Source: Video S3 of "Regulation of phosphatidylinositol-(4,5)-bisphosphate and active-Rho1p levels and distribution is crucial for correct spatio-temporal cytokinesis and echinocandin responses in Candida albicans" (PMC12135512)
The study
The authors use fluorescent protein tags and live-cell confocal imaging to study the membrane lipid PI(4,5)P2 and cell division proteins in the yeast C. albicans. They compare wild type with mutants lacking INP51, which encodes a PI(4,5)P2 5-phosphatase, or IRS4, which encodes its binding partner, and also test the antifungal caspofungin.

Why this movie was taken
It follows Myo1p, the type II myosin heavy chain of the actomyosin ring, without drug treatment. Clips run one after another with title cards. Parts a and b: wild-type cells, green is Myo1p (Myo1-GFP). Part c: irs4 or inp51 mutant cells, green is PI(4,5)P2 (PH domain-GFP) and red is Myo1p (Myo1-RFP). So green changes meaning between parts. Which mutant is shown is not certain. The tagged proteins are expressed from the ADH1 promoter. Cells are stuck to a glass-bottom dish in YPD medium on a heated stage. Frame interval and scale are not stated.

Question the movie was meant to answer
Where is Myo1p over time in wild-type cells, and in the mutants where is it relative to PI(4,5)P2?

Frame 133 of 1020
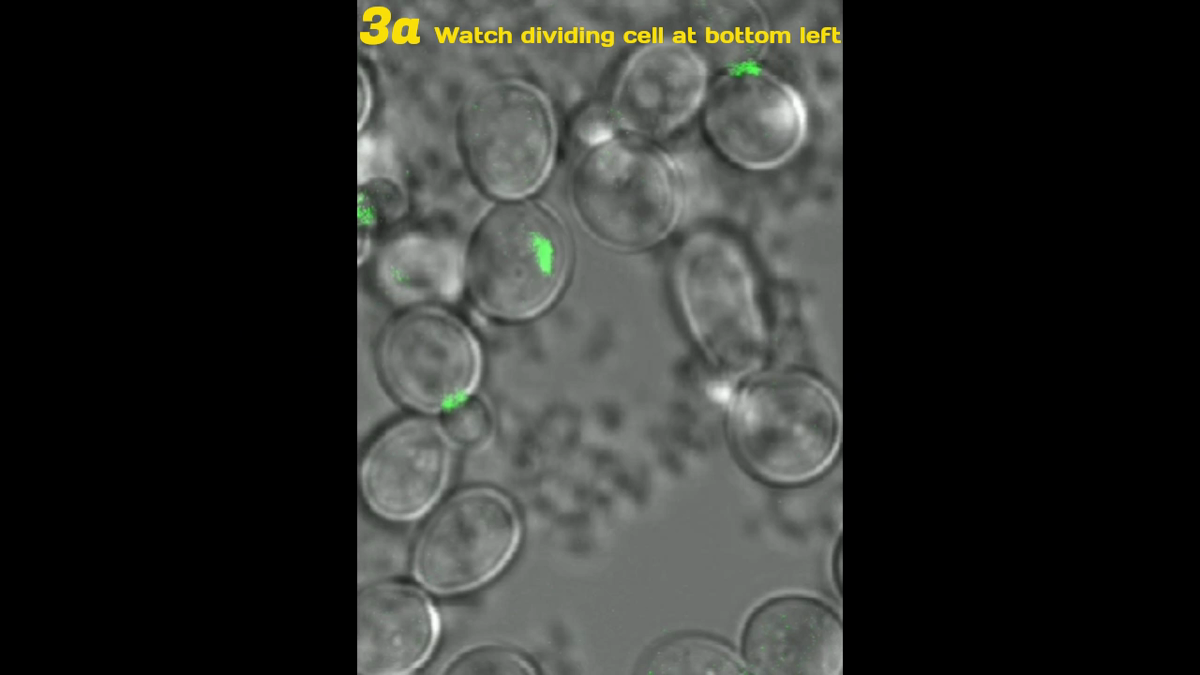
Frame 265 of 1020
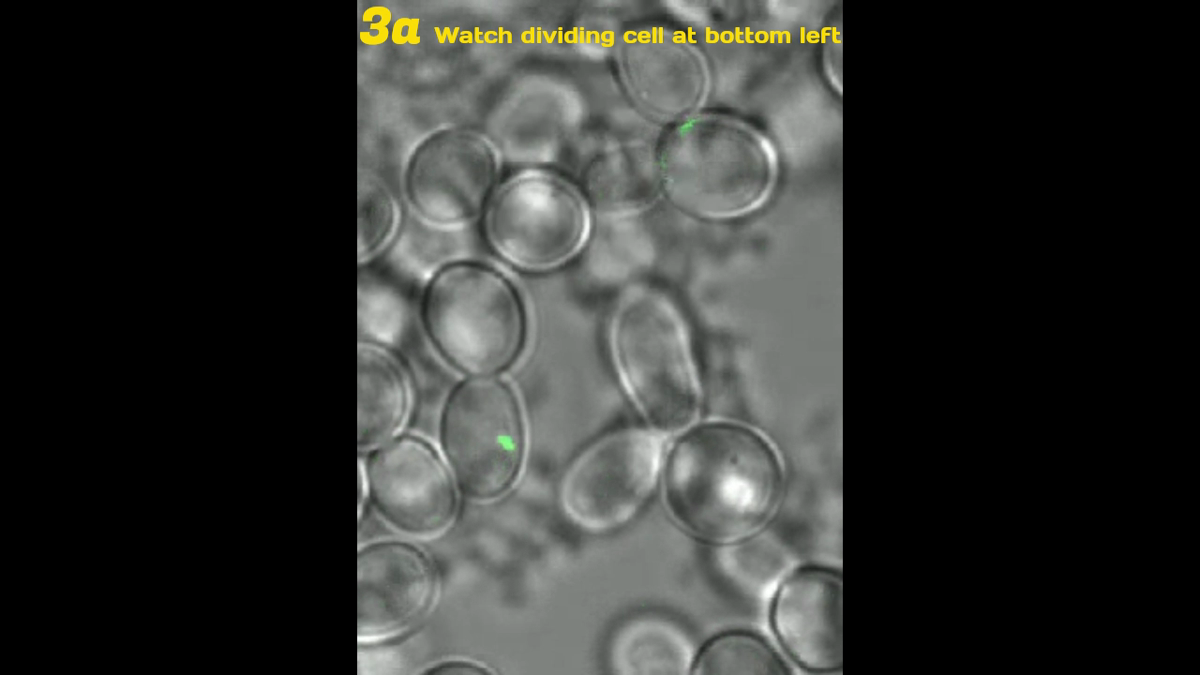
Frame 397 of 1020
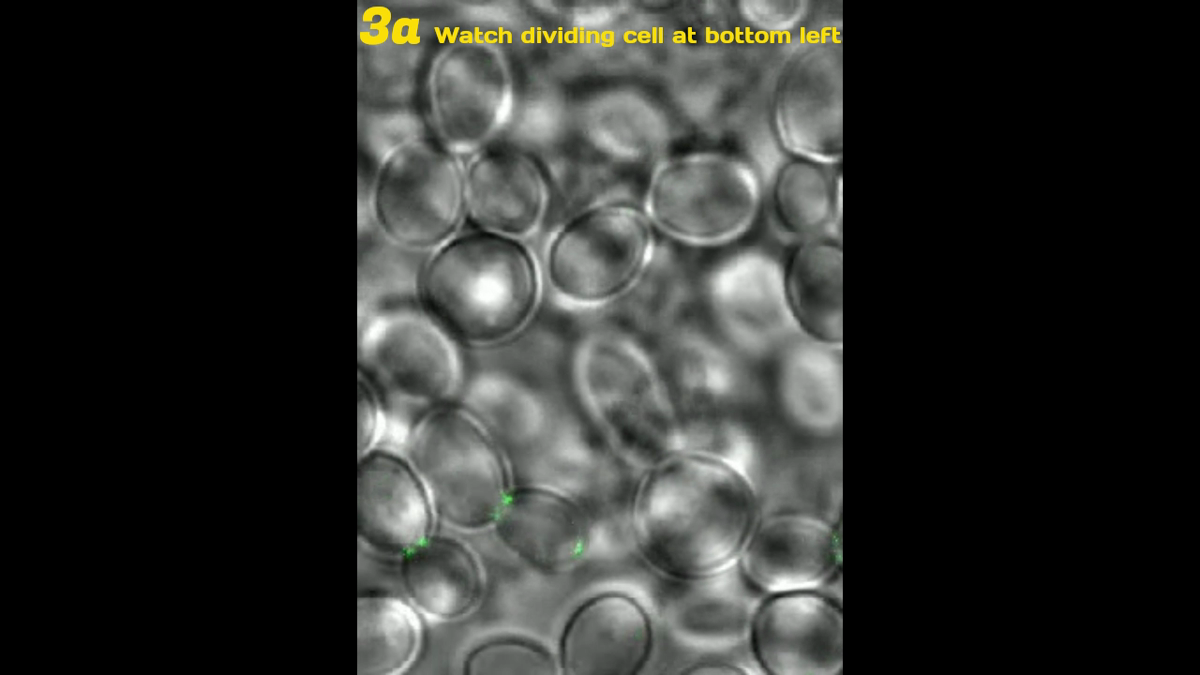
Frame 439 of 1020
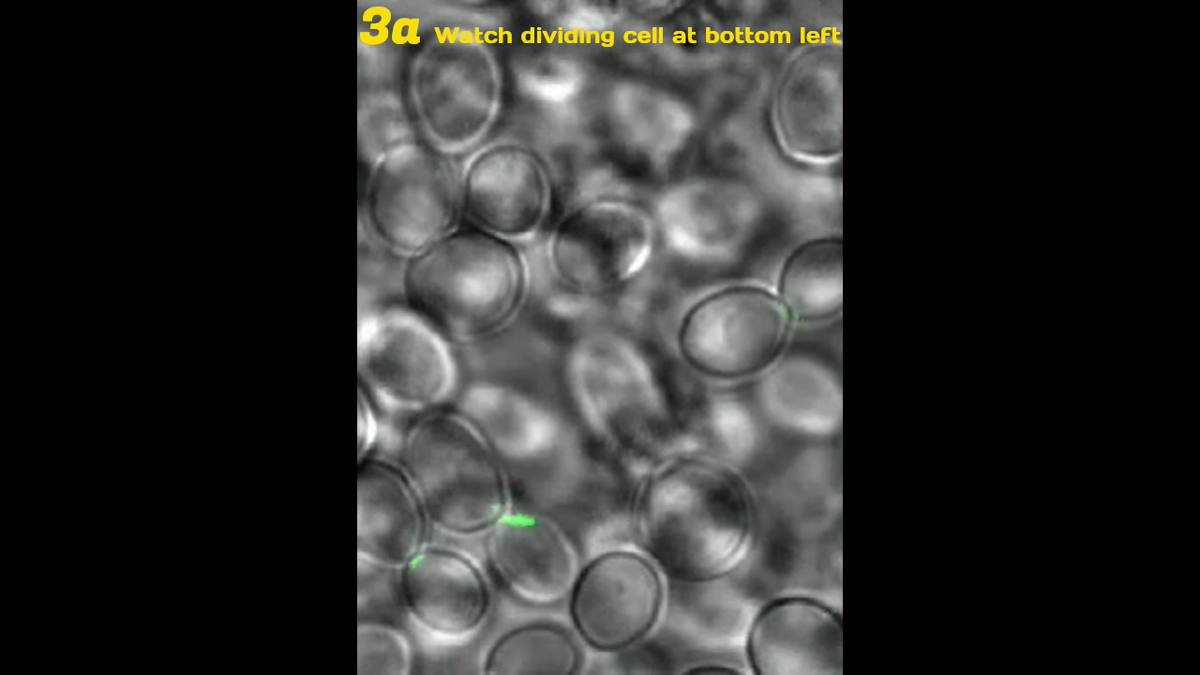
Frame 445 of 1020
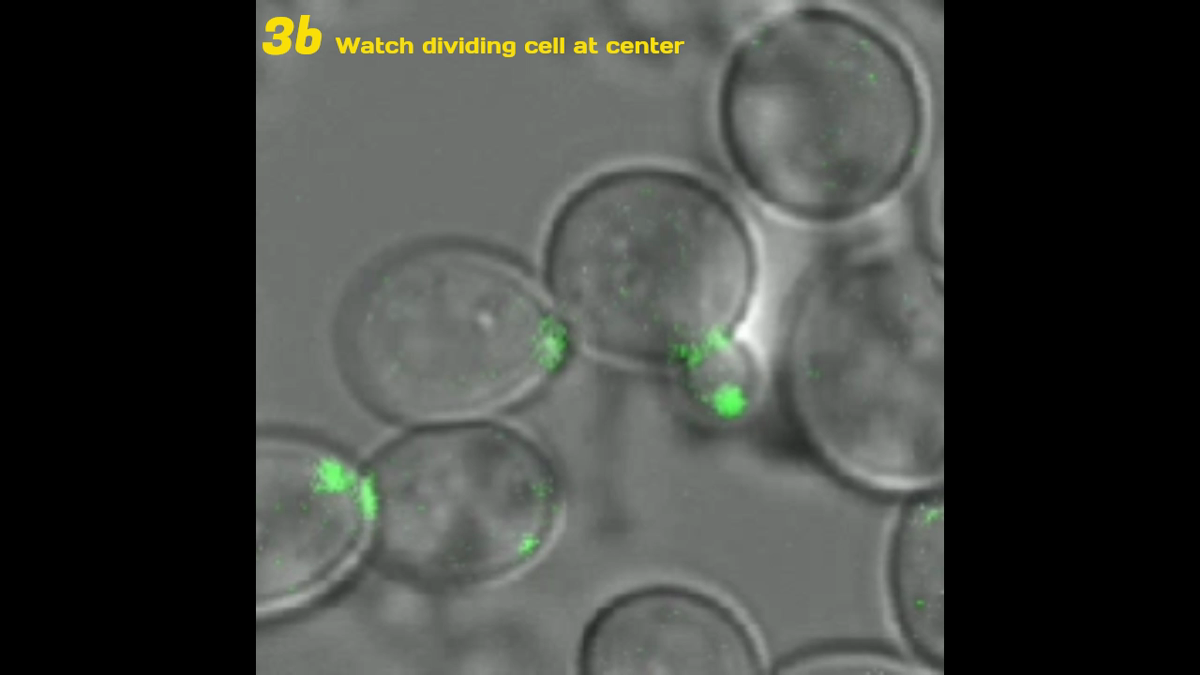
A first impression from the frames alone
One compact Myo1p cluster seems to travel the whole cycle: bud, neck, daughter, next bud tip, next neck. The frames show a bud spot (261-265) that later lies near the mother-facing pole (290), then at the tip of the daughter's new bud (319-377), then at that bud's neck (435-439). A fainter neck pool stays in place meanwhile. A type II ring myosin is not normally expected to travel as one body between polarity sites; this itinerary resembles type V myosin cargo in budding yeasts. Reuse in a second cycle suggests inherited material (inference). ADH1-driven excess or aggregation is the main alternative, and individual crossings are not resolved.

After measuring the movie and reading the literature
A myosin clump shuttles through two yeast divisions
In one wild-type Candida yeast lineage, a bright clump of tagged division protein Myo1p sat at the bud tip, moved to the division site, stayed in the new daughter, entered that daughter's own bud and moved to its neck, while a dimmer pool marked each neck.

First, what could not be tested: Myo1p at its native level, photoconversion, and loss of actin cables or type V myosin. Cause and carrier are therefore inference.

Myo1p, the type II myosin of the division ring, is expected at the bud neck. In part a it is in two places. A dim band marks each neck, and one bright cluster goes elsewhere.

I measured the cluster in every image. In the first bud it sits at the tip, 84-106 pixels from the neck, from frame 205 to 247. It retreats (96, 80, 66 pixels) and is at the neck by 271. It stays in the daughter, lies along her side wall (295-307), reaches her new bud site at 313 and is inside that bud by 319. It keeps to the growing tip until 397, crosses back at 409-421 and is at the second neck by 427. A single spot is present in 23 of 23 images from 205 to 337. The reader is right from there on. The first leg, from the large rod in the mother into her bud, is not shown: the rod vanishes at 169, and a spot a third as bright builds up at the bud tip.

Across the Myo1p movies I count 7 tip-to-neck moves in 6 lineages, with an intermediate position caught in 4. In 5 of 5 filmed far enough the cluster then lay in the daughter. Passage into the next bud was seen in one untreated lineage, and with gaps in one treated with caspofungin. Against generality, 3 of 5 wild-type budded cells showed neck signal only. Against one lasting object, signal varies 42% and the spot disperses or vanishes in several images. The neck band faded before the cluster arrived in only 1 of 3 divisions. A faint band stood at the new bud site before the cluster reached it, so the cluster is not the seed of the next ring.

The paper already states neck, daughter tip, division site for wild type, and its Fig. 8 shows a cluster passing to the daughter and a new bud site, read as a drug effect. What is left is carry-over without drug and a separate neck pool.

My reading (55%) is that surplus Myo1p, made from the ADH1 promoter beside the native gene, gathers in one assembly that follows cell polarity. Active Rho1p switches from tip to neck similarly. The light chain Mlc1, shared with type V myosin in budding yeast, is only a lead. Native behaviour and serial reassembly (20% each) remain open. Native-level tagging with photoconversion would decide.

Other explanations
1. Native C. albicans Myo1p behaviour, a tip body reused each cycle (20%). For: the authors call it wild-type localisation; 7 of 7 tip clusters moved to the neck. Against: constitutive extra copy; an unusually large rod in the mother; neck signal only in 3 of 5 wild-type budded cells in this plane. In S. cerevisiae Myo1 is described at the presumptive bud site and neck only.

2. Serial disassembly and reassembly, or several bodies (20%). For: signal absent or dispersed at 169-193, 385, 403 and 545-563; 42% signal variation; a 68-px step at 313; intermediates missed in 3 of 7 events. Against: one compact spot in 23 of 23 images (205-337), with positions between sites at 265, 295-307 and 409-421.

3. Inert aggregate drifting, or tethered to an organelle such as vacuole or nucleus (5%). Against: 7 of 7 reached the neck around division. No organelle marker was available.

4. Fluorophore or display artefact (<1%). Against: seen with GFP and RFP; Act1-RFP from the same locus gives many small patches.

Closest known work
Nearest: PMC12135512 (source, opened): the same one-cycle itinerary in text. What is left as new: carry-over into the next cycle without drug (one lineage) and the separate neck pool.

PMC7710916 (review, passages opened): S. cerevisiae Myo1 marks the presumptive bud site and neck until cytokinesis ends; Mlc1 is a shared light chain of Myo1, type V Myo2 and Iqg1. Fission yeast Myp2 makes interphase spots near the nucleus at high temperature. Same: compact myosin-II bodies outside a ring. Differs: no travelling, inherited body in the passages read.

PMC3281053 (passages opened): Aspergillus MyoB at native level forms strings that coalesce into septal rings and leave them. Same: mobile myosin-II assemblies. Differs: many strings, no tip-to-neck shuttle.

PMC1559645 (passages opened): S. cerevisiae Myo1-GFP scored by fluorescent bud necks; no travelling cluster in the passages read.

PMC8546852 (passages opened): C. albicans Mlc1 as a Spitzenkörper component; no Myo1 hit in my keyword search.

PMC9010424 (abstract only): Myo2 carries mitochondria into the bud; same transport logic, different cargo.

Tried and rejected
Duplicate or spliced images: each of the 52 images in part a differs from the last. Focus loss as cause of the missing rod at 169: DIC sharpness unchanged, though the rod leaving the plane is not excluded. Conserved material by integrated signal: fails as a test, near-saturated and varying 42%. Ring fades before the cluster arrives as a rule: rejected, clear in 1 of 3 divisions. Merging with the ring at 427-439: cannot be told from lying beside it. Ring constriction versus dispersal at 247-265: not resolved. Generic RFP clumping: S2 Act1-RFP does not show it. Universality: rejected, 3 of 5 wild-type budded cells show neck signal only.

